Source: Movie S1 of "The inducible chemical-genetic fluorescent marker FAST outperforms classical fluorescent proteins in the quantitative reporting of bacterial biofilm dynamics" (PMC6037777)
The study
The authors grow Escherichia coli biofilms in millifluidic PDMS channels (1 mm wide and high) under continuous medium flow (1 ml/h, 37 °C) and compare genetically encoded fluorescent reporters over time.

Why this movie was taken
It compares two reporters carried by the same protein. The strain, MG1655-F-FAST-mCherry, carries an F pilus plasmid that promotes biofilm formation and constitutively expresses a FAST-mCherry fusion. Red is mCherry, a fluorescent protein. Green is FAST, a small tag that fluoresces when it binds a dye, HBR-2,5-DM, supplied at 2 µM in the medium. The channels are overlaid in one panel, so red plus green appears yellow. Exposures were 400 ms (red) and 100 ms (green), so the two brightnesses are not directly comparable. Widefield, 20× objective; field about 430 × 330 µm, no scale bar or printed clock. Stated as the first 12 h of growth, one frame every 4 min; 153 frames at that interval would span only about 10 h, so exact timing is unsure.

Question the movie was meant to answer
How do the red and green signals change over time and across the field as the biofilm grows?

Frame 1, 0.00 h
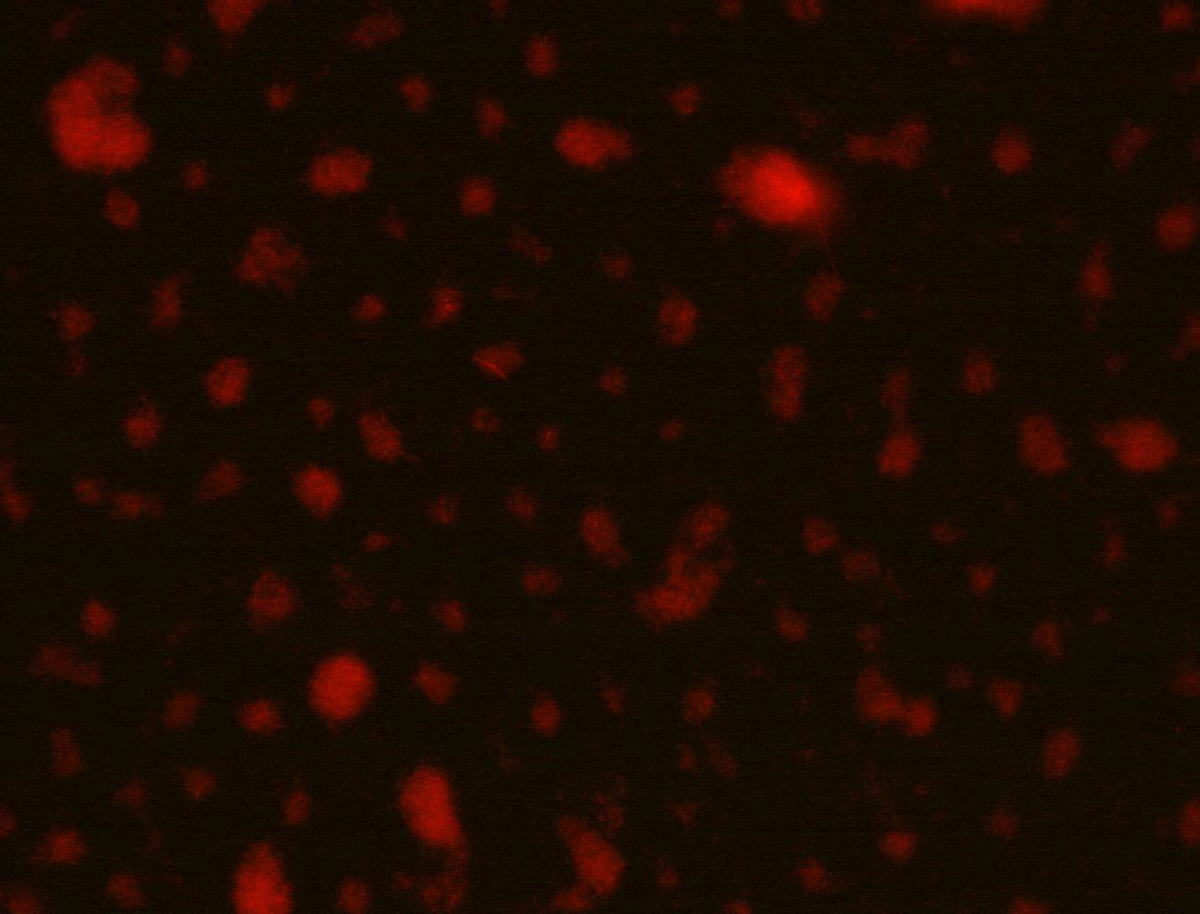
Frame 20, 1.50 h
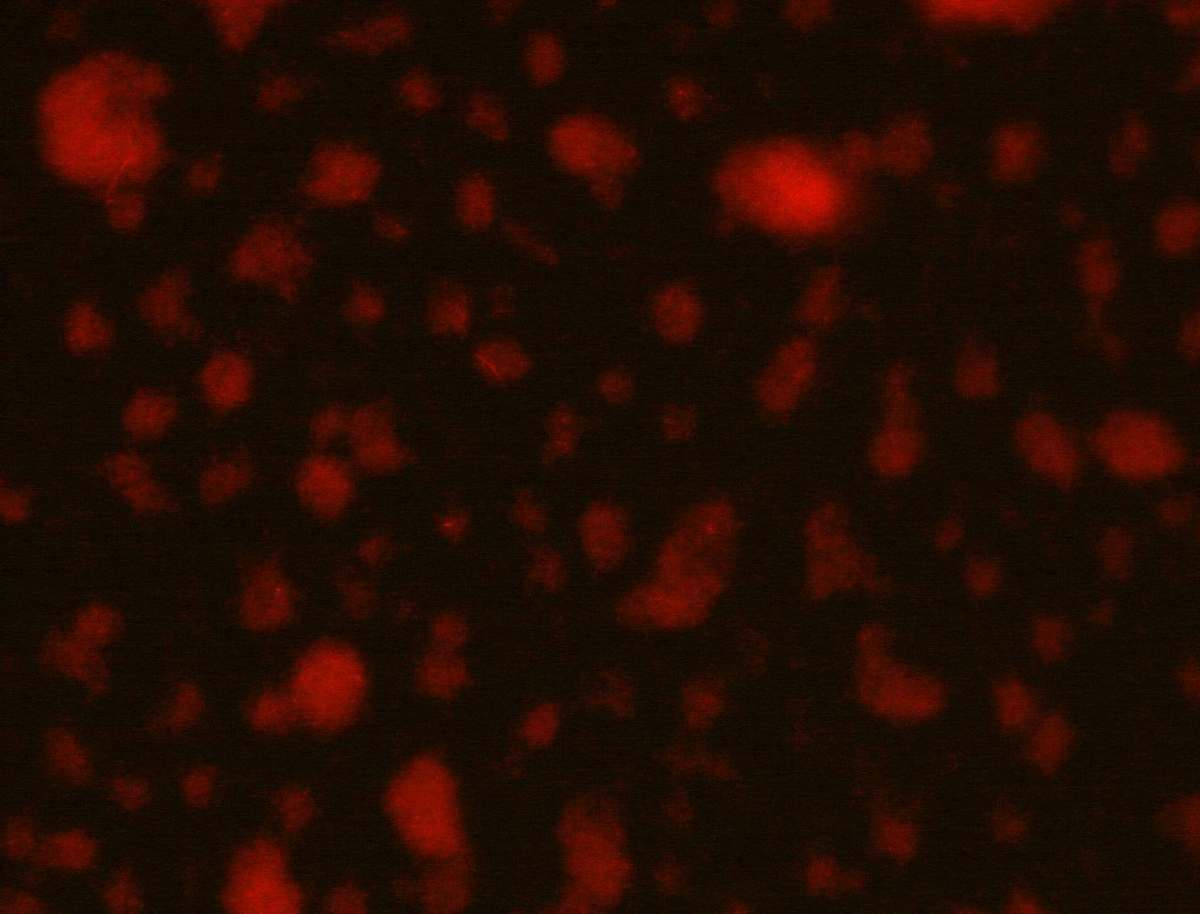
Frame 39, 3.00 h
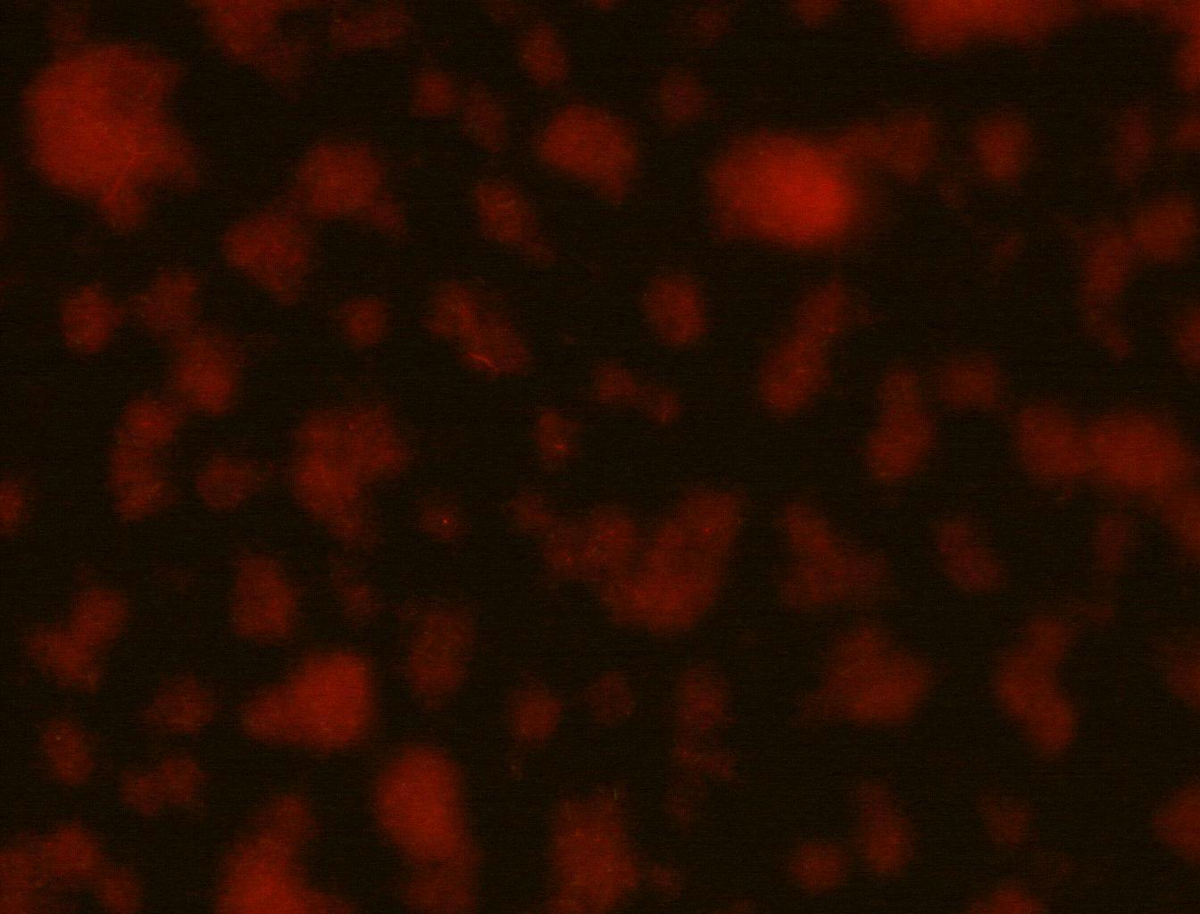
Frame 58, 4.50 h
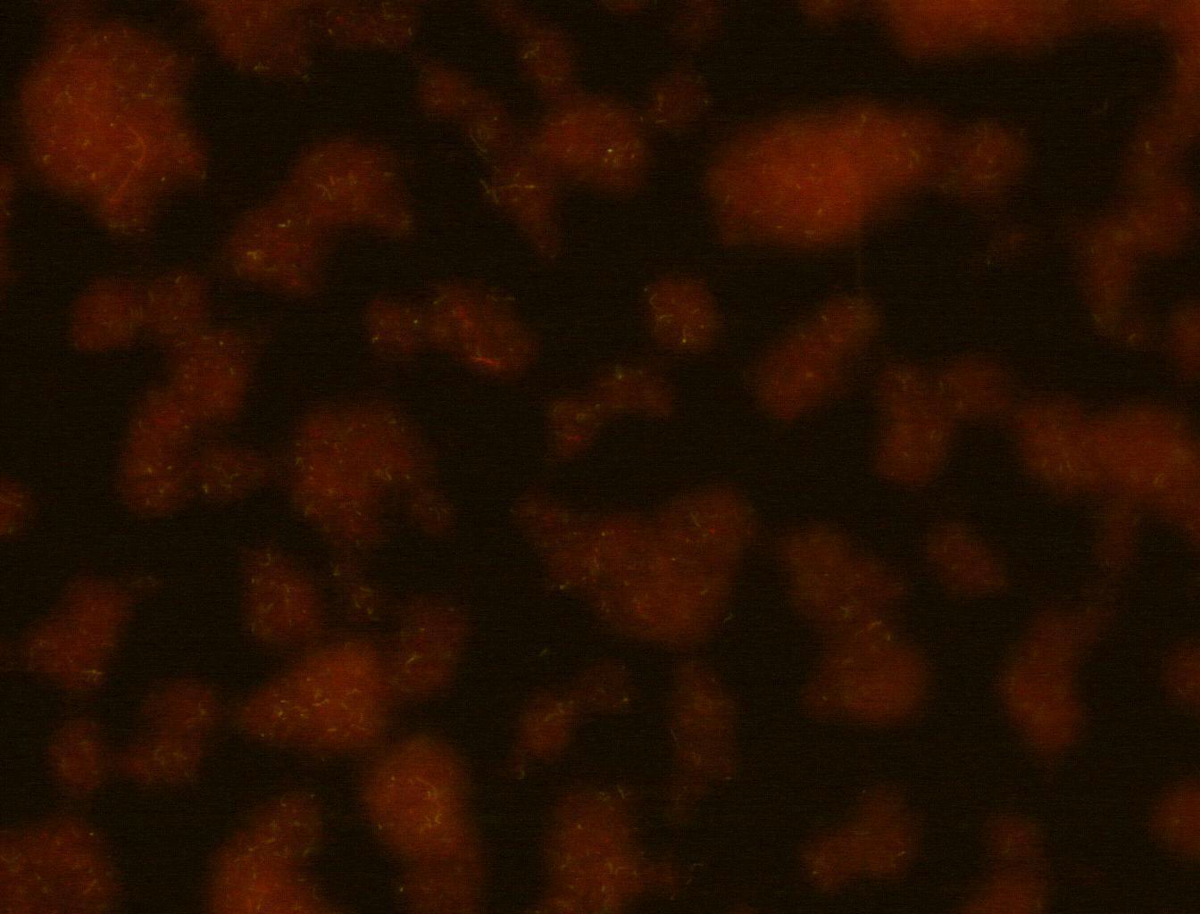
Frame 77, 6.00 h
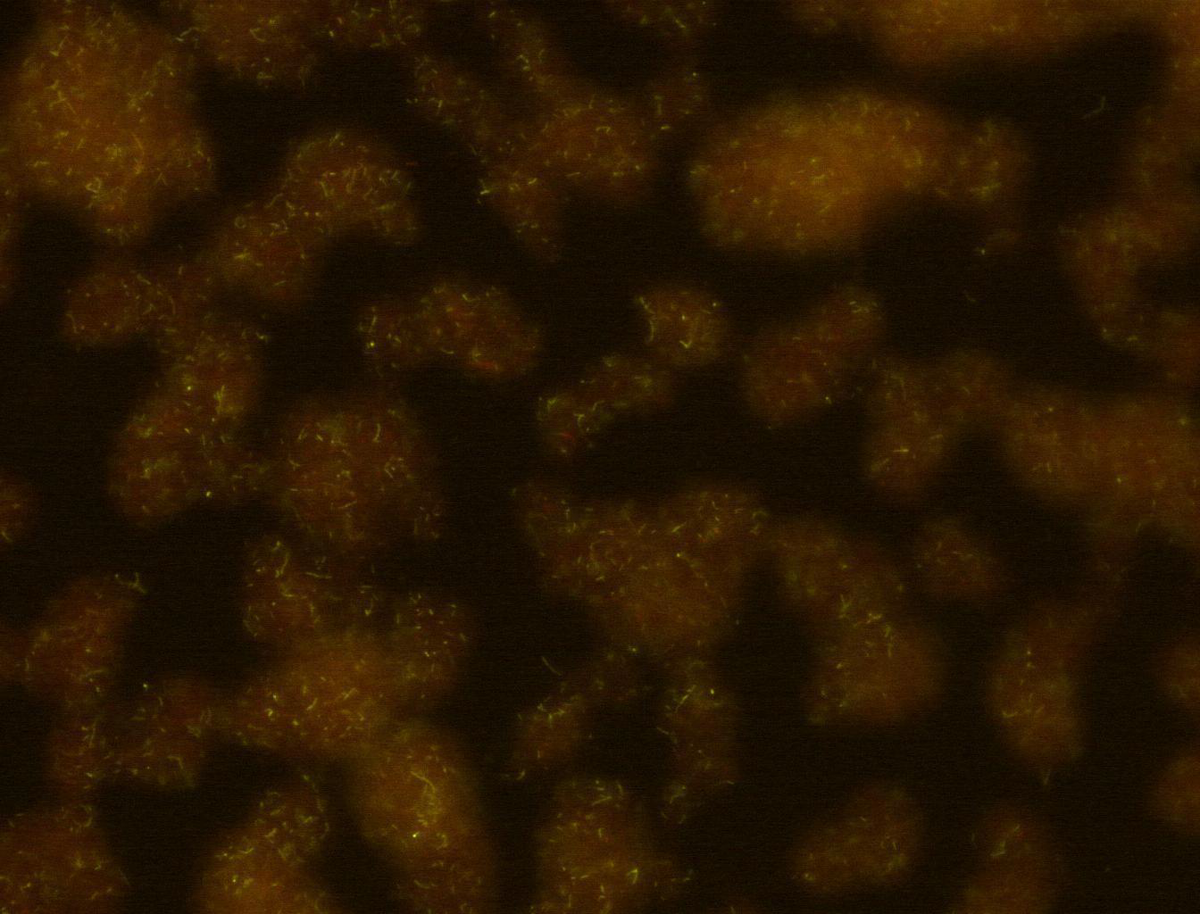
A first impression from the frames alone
A thin, straight fluorescent tether links two separate microcolonies for hours. Seen in frames: a faint thin line runs from the lower right side of the thick cluster to the tip of the small cluster below. It is discernible in several close-ups from about 0.3 to 3.7 h and clearest at 4.4-5.1 h, when it carries both reporters and at 4.7 h seems to arch up over the thick cluster. It spans a gap of roughly 20 µm and fades from view after about 5.5 h. The lower cluster's tip points along it, and the two clusters later meet close to the same place, around 9 h. None of the notes mention it. Inference: it could be one very long filamentous cell, a chain of cells, or a streamer of cells and matrix or pili strung across the flow. It might guide growth or mechanically couple the colonies. F pili themselves are far too thin and are not labelled, so the light would have to come from cells or from released fusion. A fixed scratch or wall defect scattering fluorescence is the main alternative, because the line is straight and nearly vertical.

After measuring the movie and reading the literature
A flexible bacterial thread between two colonies
A single thin glowing thread lies between two bacterial colonies for hours; for about 40 minutes it swings sideways, then it stays nearly still for about 45 minutes, but whether it is tied to both colonies could not be tested.

What cannot be tested comes first: this is one thread in one movie, without depth, stains or any cutting test. Whether it is tied to both colonies, what it is made of and why it forms are unknown.

The thread itself is real. It lies in the gap between the thickest colony and the elongated colony below, and is visible in single frames at the start and again from about frame 48. In all 29 frames from 47 to 75 its fitted brightness exceeds every fit accepted in empty gap. In 47 of 48 earlier frames a narrow ridge joins the colonies, although from frames 23 to 43 that ridge may be the colony's own tapering haze. The line carries both reporters. It is greener than four nearby colonies in 12 of 13 frames, with frame 69 the exception, so it is not simply colony light scattered by a scratch.

The stage jitters by about 6 pixels, so motion was measured against cell-scale landmarks, in four independent choices of reference. Over 11 frames, 47-57, the thread wanders 14-15 pixels, about 5 µm. Over the next 12 frames its position varies by about 1 pixel. A fixed defect is excluded, and so is a tether held taut for the whole period. While swinging, tilt follows position moderately (r about 0.65), which is compatible with a hinge at the upper colony, but frame 48 does not fit and the sway ratio in a check did not show a hinge.

It is tempting to say that the lower colony then caught the thread. The quiet period fits that, but so would steadier flow or an overhang. Tilt keeps changing beyond fit error in the quiet period and grows again in frames 70-75. The thread is also blurrier than in-focus cells, so it may lie above the lower colony. I put attachment at both ends slightly below even.

Guidance of growth is not supported: the gap fills broadly, not first along the line. Mechanical coupling was not testable.

The paper does not mention the thread. Figure 7B, the same field, does not resolve it, and Figure 5, the same strain, holds curves only. The nearest paper opened describes thin flow-aligned filaments joining Bacillus subtilis microcolonies over days; long shear-aligned E. coli filaments are also known. What remains is a small new case: one E. coli thread, within hours, that swings and then goes quiet. Confocal stacks, DNA and membrane stains, and a strain lacking F pili would settle its nature.

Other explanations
1. Scratch or wall defect. Against: moves 14-15 px against all four landmark sets; G/R differs from colonies in 12 of 13 frames. For: none beyond its straightness. 0.03.

2. Stage jitter or noise. Jitter up to about 6 px is real and explains the raw motion in frames 62-68, not frames 47-57. Amplitude exceeds the empty-gap maximum in 29 of 29 frames. 0.02.

3. Streamer overhanging the lower colony, never attached. For: blurred, tilt changes throughout, swing in frames 47-57. Against: about 1 px residual movement over 12 frames. 0.35.

4. Tether continuous from frame 1, held at both ends for most of the time and slackening only around frames 47-57. For: narrow ridge in 47 of 48 early frames, and in frames 1-8 the line runs down the edge of the lower colony. Against: the wide ridge in frames 23-43 may be colony haze. 0.35; compatible with the best explanation. A tether fixed throughout, as first described, 0.05.

5. Two different threads, early and late, at x about 834 and 855. Not excluded. 0.2.

6. Guiding growth or mechanical coupling. Gap closure is broad, against guidance. The motion correlation in a check was unusable; coupling is untested. 0.05.

7. F pili alone: unlabelled and too thin (established knowledge). Their help in holding cells is untested.

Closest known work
Nearest: PMC11735801 (opened). Bacillus subtilis microcolonies in laminar flow bear thin flow-aligned filaments from their tips; aligned neighbours join into lines and merge through streamer growth. Same: thin filament from a thick colony reaching a neighbour. Differs: species, days not hours, much larger. Left as new here: one E. coli thread within hours, with a measured swing followed by a quiet period.

PMC6274349 (opened): filamentous E. coli in shear align within about 10° of flow and exceed 100 µm; it cites shear-aligned filaments spanning two adhesive patches (that paper not opened). Differs: drug-induced filaments on bare surfaces.

PMC10710452 (opened): Burkholderia streamers on pillars depend on extracellular DNA.

PMC4895183 (opened): Pseudomonas putida threads in tubes attached only at some points.

PMC9605341 (opened by keyword): microcolony architecture in flow chambers; only reference-list hits.

PMC4538384 and PMC5371073: abstracts only.

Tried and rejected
Raw motion was first read as swaying throughout; landmarks show frames 62-68 are stage jitter. Patch phase correlation locked near zero on the upper colony and was discarded, with its thread/lower-colony correlation. Cumulative registration agreed in sign but was superseded. The colour ratio of a check was an 8-frame mean; per frame it fails at frame 69. My earlier view that the thread's continuity before frame 48 was unresolved is softened by the ridge in 47 of 48 frames. The field-wide line filter ranked the thread 4 and 2 in frames 58-62 but also picked cells and colony tips, so it cannot count threads. Transient streaks (11) were too few to fix flow direction. The bottom/top sway ratio, 2.0 with interval 0.65-3.2, did not show a hinge.

